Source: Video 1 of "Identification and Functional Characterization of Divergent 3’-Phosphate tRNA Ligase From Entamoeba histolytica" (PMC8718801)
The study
The authors examine two RtcB proteins, EhRtcB1 and EhRtcB2, of the protozoan parasite Entamoeba histolytica. RtcB proteins are RNA ligases known for joining tRNA halves after intron removal. The authors study their ligase activity, their role in tRNA processing and growth, and where each is found in the cell.

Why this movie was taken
To look at the distribution of the protein in living amoebae. Live, unfixed trophozoites ectopically express EhRtcB1 fused at its amino terminus to GFP (green). Hoechst (blue) stains nuclear DNA. Both are overlaid on differential interference contrast (grey) in a single merged panel. Time-lapse on an LSM 780 confocal microscope, 20 frames; the frame interval is not stated and no clock is printed. Scale bar 20 µm.

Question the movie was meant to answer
Where in the living trophozoites is the GFP-tagged protein, in relation to the Hoechst stain, and does this change as the cells move?

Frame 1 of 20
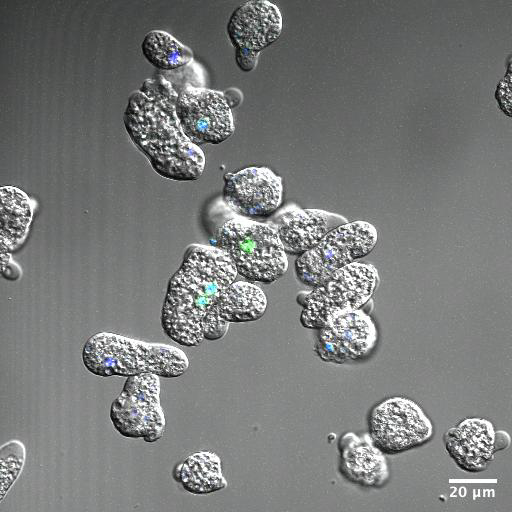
These are Entamoeba histolytica trophozoites, the motile, feeding stage of the parasite. Each cell has a granular, vacuole-packed endoplasm that actomyosin contraction can drive into clear, blunt pseudopods, and usually one nucleus a few micrometres across. In other eukaryotes, RtcB seals the two exon halves left when an intron is cut from a pre-tRNA. In vertebrates this happens in the nucleus, while a cytoplasmic pool of the same ligase joins a stress-response mRNA (PMC13586215), so where EhRtcB1 resides hints at where it could work. The experiment asks whether the GFP fusion stays with nuclear DNA as the cell body deforms and flows.

The amoebae appear live and probably motile: several are elongated, and others bear smooth, organelle-poor bulges typical of pseudopods or blebs. GFP-EhRtcB1 is concentrated in compact foci rather than spread through the cytoplasm. One cell in the central cluster has a bright GFP body about 6 µm wide, nucleus-sized but with little visible Hoechst, while its neighbour has two adjacent bodies where GFP and Hoechst overlap. That pair could be two nuclei, or DNA-containing vacuoles. A cell in the upper cluster also has one nucleus-sized body positive for both. Two other cells have an equally clear Hoechst body with almost no GFP, which points to uneven expression, and many show only weak, scattered Hoechst, from uneven dye uptake or nuclei outside the optical section. Nuclear enrichment is therefore plausible, but one frame cannot settle it.

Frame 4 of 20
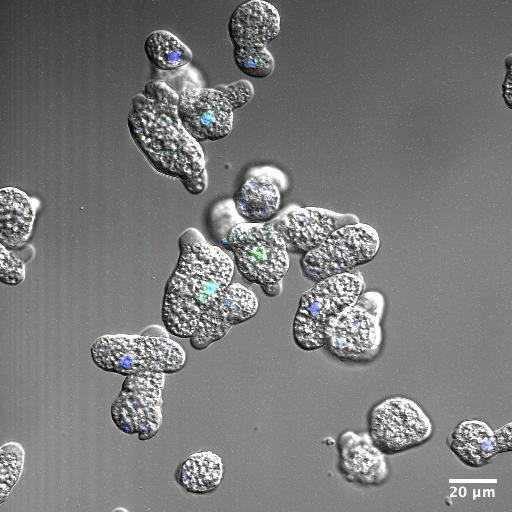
The trophozoites are crawling by pushing out clear, bleb-like pseudopods that endoplasm then fills. The cell with the paired bodies raises a smooth, organelle-free cap, and its GFP-bright neighbour pushes out a small bulge on the opposite side. In the upper cluster, a once-clear bulge has lengthened and become granular. In other work, *E. histolytica* migration starts with blebbing, followed by pseudopod growth that guides displacement (PMC10217974), and blebs in general form where internal pressure lifts membrane off the actin cortex (PMC13083957); that probably applies here.

GFP-EhRtcB1 stays in compact bodies and does not visibly spread into the new pseudopods. In the paired-body cell, one body keeps strong GFP and Hoechst overlap while the other fades, probably by leaving the optical section. The fading body loses its Hoechst before its GFP, so a body that holds DNA can pass through a phase that looks like GFP alone. The GFP-bright body still shows little Hoechst as its GFP dims by about a third, and it could be cut in the same way. Conversely, a cell at the edge of the central cluster now reveals a nucleus-sized Hoechst body with little GFP, supporting the idea that some nuclei were out of section and that expression is uneven. Nuclear enrichment thus remains plausible, but not uniform.

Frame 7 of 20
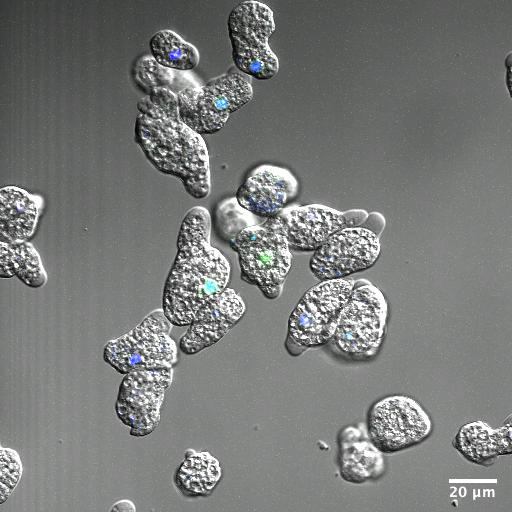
The trophozoites are completing the second half of their pseudopod cycle, as endoplasm flows into the clear protrusions and carries nuclei along. In the paired-body cell, the clear cap has become a long lobe filled with granules almost to its tip. The upper-cluster cell has poured into its side arm, and its body positive for both GFP and Hoechst has shifted about 8 µm the same way. At the field edge, a Hoechst body moves through the narrow neck of one cell into the granule-filled lobe beyond and then leaves the field, so nuclei can pass tight constrictions with the flow. Elsewhere, two neighbouring cells push out fresh clear blebs.

GFP-EhRtcB1 stays compact through this flow, and the strongest overlap with Hoechst persists, favouring nuclear retention in some cells. In a second upper-cluster cell, a nucleus-sized Hoechst body sharpens inside the newly filled lobe and carries weaker GFP, another case of overlap. The second paired body has nearly vanished, while the separate GFP-bright body still lacks Hoechst, so it could be a poorly stained or off-centre nucleus, or a cytoplasmic accumulation. Scattered Hoechst puncta in the round cell probably reflect vacuolar DNA or dye.

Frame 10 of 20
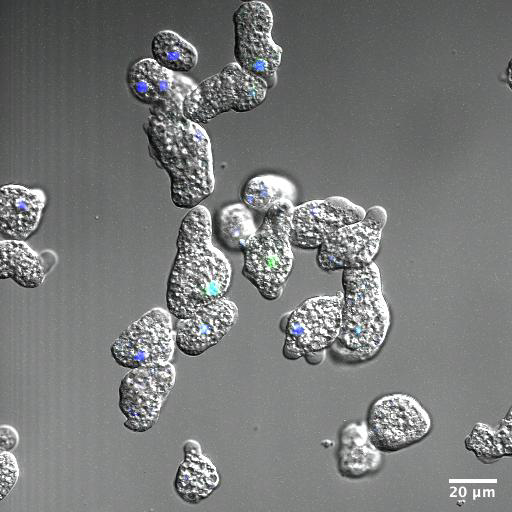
The trophozoites keep cycling through clear pseudopods and endoplasmic refilling, and the nuclei follow to different degrees. In the upper-cluster cell, the body positive for GFP and Hoechst rides about 13 µm toward the advancing end, then dwindles to a faint patch, probably because it leaves the optical section. GFP and Hoechst travel together until then, strengthening the case for nuclear residence.

Nuclei need not lead. The GFP-bright cell squeezes a granular lobe between its neighbours while its GFP body stays behind in the broad part of the cell, compact and still with little Hoechst. In the rounded cell at the far end of the central cluster, a clear cap fills into a long arm that reaches the next cell, while its small body with GFP and Hoechst remains at the base. The isolated round cell becomes pear-shaped behind a new bleb.

Two strong Hoechst bodies without visible GFP come into view in an upper-cluster cell, which may be binucleate; about 7% of trophozoites in one axenic culture had two nuclei (PMC2659751). EhRtcB1 labelling therefore varies between cells, probably through uneven expression.

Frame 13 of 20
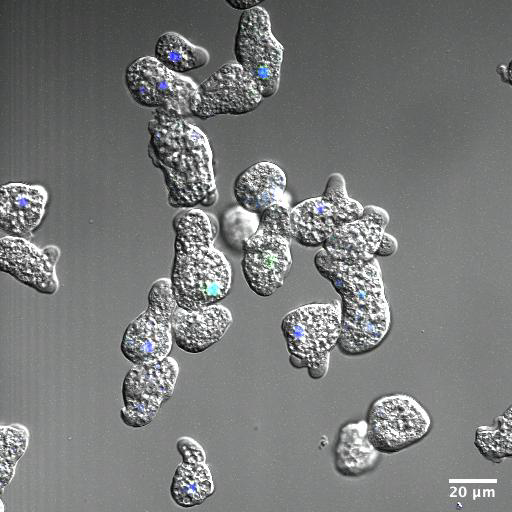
The trophozoites continue their bleb-and-refill cycle, and some now protrude while their nuclei stay put. The GFP-bright cell's neighbour, on the side away from the paired-body cell, turns a broad clear cap into a narrow, still clear pseudopod, while its Hoechst body stays in the granular endoplasm behind. The separate cell beside the long arm pushes out a clear finger that granules then enter, again leaving its Hoechst body near its original place. Endoplasm thus probably flows past nuclei as well as carrying them.

In the paired-body cell, GFP-EhRtcB1 remains concentrated with Hoechst, though some GFP fringes the overlap, close to the limit of the movie's colour resolution. The Hoechst-poor GFP body loses about a third of its signal and becomes patchy without moving. The paired-body signal stays steady beside it, which argues against bleaching or a focus change across the whole field; the body probably tilted or sank out of the section, though local dispersal is possible. In the long neighbouring cell, the small GFP- and Hoechst-positive body travels about 15 µm, speeding up, while other Hoechst puncta lie nearby. It could be a partly sectioned nucleus or a DNA-containing vacuole, so overlap alone does not prove nuclear residence.

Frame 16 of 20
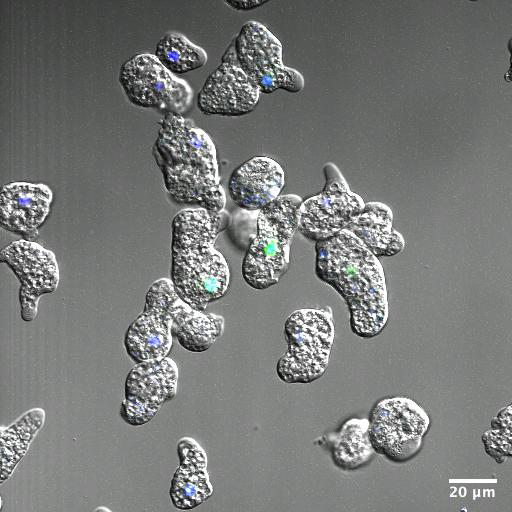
The GFP-bright trophozoite now gives the best evidence yet that its EhRtcB1 body is nuclear. The patchy signal tightens and roughly triples over successive frames, and Hoechst rises with it, from almost nothing to a strong patch inside the GFP. Two signals rising together favour a nucleus returning to the optical section over late dye entry or dispersal and reassembly of the protein, though GFP still extends beyond the DNA.

In the long neighbour, a roughly nucleus-sized GFP body with little Hoechst emerges close to where the small double-positive body was last seen, and shifts about 5 µm toward the broadening end as the opposite end narrows. It may be the same nucleus cut away from its DNA, as the second paired body was while fading. Hoechst puncta lie apart from it, however, so the earlier body may instead have been DNA or dye in a vacuole.

The cell below merges two clear blebs into one granule-filled lobe, leaving its Hoechst body behind, whereas an upper-cluster nucleus, positive for Hoechst and weakly for GFP, shifts about 4 µm toward a new bleb. The paired-body cell keeps its strong GFP–Hoechst overlap. No GFP visibly enters the pseudopods.

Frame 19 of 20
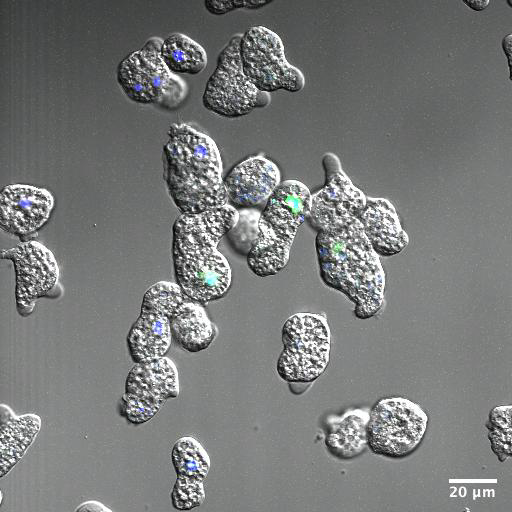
The GFP-bright trophozoite now moves its nucleus forward, into the lobe it had earlier squeezed between its neighbours. Its EhRtcB1 body barely moves at first, then speeds up (about 1, 7 and 12 µm per frame), covering about 20 µm in all, while the cell's front and rear outlines advance only about 5–6 µm. The nucleus therefore travels through the cell, most simply on internal flow, perhaps driven by contraction at the rear; *E. histolytica* has no microtubules outside the nucleus to pull it (PMC5986921). GFP stays compact around its Hoechst-positive part throughout, strengthening the nuclear reading for this cell. The small cell below the clusters does the same: its Hoechst body passes from the rear into the front lobe beyond a narrow waist.

In the long neighbour, the GFP body moves about 10 µm further toward the broad end as the opposite end shortens. Hoechst patches remain beside it, so its identity is still uncertain. In the paired-body cell, GFP now extends beyond one side of the Hoechst, either because the second body is returning to focus or because some EhRtcB1 lies outside DNA. Two Hoechst bodies reappear in an upper-cluster cell, supporting a binucleate state.

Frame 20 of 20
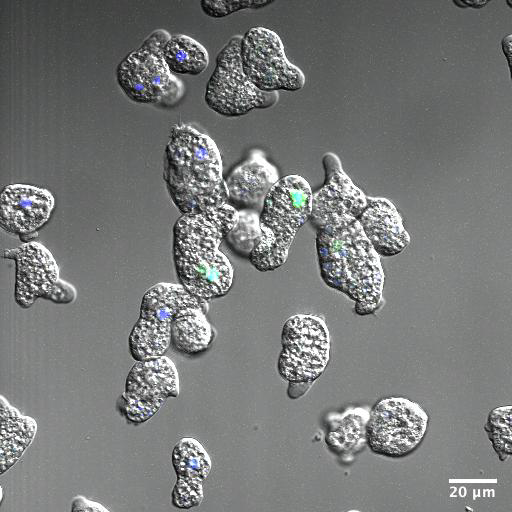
The trophozoites end the movie still cycling between blebbing and refilling, and one lagging nucleus now catches up. In the cell below the GFP-bright trophozoite's cluster, the Hoechst body that stayed behind during lobe filling, and had begun to move one frame earlier, advances about 6 µm toward the bend, as granular endoplasm pushes past its round neighbour. Nuclear lag is thus temporary here, probably ending when endoplasmic flow carries the nucleus along. A cell at the field edge extends its clear bleb several micrometres, and granules enter its base.

In the GFP-bright cell, EhRtcB1 advances about 3 µm with the cell front and still surrounds a Hoechst-positive centre of much the same size. That fits a nucleus with protein in and around its DNA, though a perinuclear shell remains possible at this resolution. The paired-body cell keeps its overlap plus a separate GFP patch with little Hoechst. The long neighbour's GFP body has nearly stopped and dims, with Hoechst patches still beside it.

Across the movie, EhRtcB1 stays compact and mobile, often with DNA but not exclusively, and never visibly fills the pseudopods at this brightness.

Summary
*Entamoeba* trophozoites probably move by raising internal pressure, as blebbing cells do in other work. Clear blebs bulge out and granular endoplasm then fills them, carrying nuclei along irregularly. The frame interval is unstated, so times are frame numbers.

In frames 1–7, the paired-body cell raised a clear cap that became a granular lobe, while an upper-cluster nucleus moved with the flow. By frames 10–13, several cells protruded while their nuclei stayed behind. In frames 16–20, the GFP-bright cell's EhRtcB1 body, now partly Hoechst-positive, travelled about 20 µm into the front lobe, and a lagging nucleus in a neighbouring cell moved forward in frames 18–20.

GFP-EhRtcB1 stayed in compact bodies throughout and never visibly filled the pseudopods. Its brightness changed as bodies apparently crossed the optical section, and many cells with clear Hoechst-stained nuclei showed little or no GFP, probably reflecting uneven expression.

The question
The movie answers partly. In the clearest GFP-positive cells, EhRtcB1 concentrates in nucleus-sized bodies that overlap Hoechst, favouring nuclear enrichment. The paired-body cell shows this in frames 1–20, one upper-cluster cell in frames 1–9, a second, weaker one in frames 4–18, and the GFP-bright cell in frames 16–20. The higher-magnification film of the set, taken by file order to show the same protein, agrees: GFP covers the whole Hoechst body and extends somewhat beyond it.

Overlap is incomplete: the GFP-bright body lacks clear Hoechst in frames 1–14, and GFP lies beside the DNA in frame 20. The long neighbour's GFP body remains unidentified in frames 15–20. I saw no redistribution with movement; bodies moved with the endoplasm. Absence of GFP from pseudopods is a limit of display, since the higher-magnification film shows faint signal in cytoplasm and pseudopods, far below the nuclear level. Films taken to show EhRtcB2 differ, with GFP filling cytoplasm and pseudopods, so the compact pattern is not simply what any GFP fusion does here. A single optical section, no nuclear-envelope marker and no GFP-only control still leave perinuclear protein possible.

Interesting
1. Nuclei follow protrusion with a delay, then move quickly (GFP-bright cell, frames 16–20; neighbouring cell, frames 13–20). They may be held in place until endoplasmic flow overcomes drag or tethering. The lag is clear, the mechanism a guess. Track nuclei and granules together at known intervals, with and without actomyosin inhibitors.

2. The GFP-bright body shows little Hoechst at first, then a Hoechst-positive centre surrounded by GFP (frames 1–20), and the second paired body loses Hoechst before GFP (frames 1–4). EhRtcB1 may also occupy a DNA-poor nuclear region, perhaps the nucleolus, which lies at the nuclear edge in this species (PMC4712492), or a perinuclear shell. Focus could also explain it; GFP and Hoechst rising together in frames 14–16 make late dye entry less likely. Confidence is low. Take rapid z-stacks with nuclear-envelope and nucleolar markers, and compare tagged with endogenous protein.

3. One upper-cluster cell contains two Hoechst bodies (frames 10–13 and 18–20), suggesting binucleation, perhaps from nuclear division without cytokinesis, which is uncoupled from the nuclear cycle in this parasite (PMC2659751). Confidence is moderate, because ingested DNA or overlapping cells could mimic it. Test with a nuclear-envelope marker, z-stacks, DNA quantification and lineage tracking.

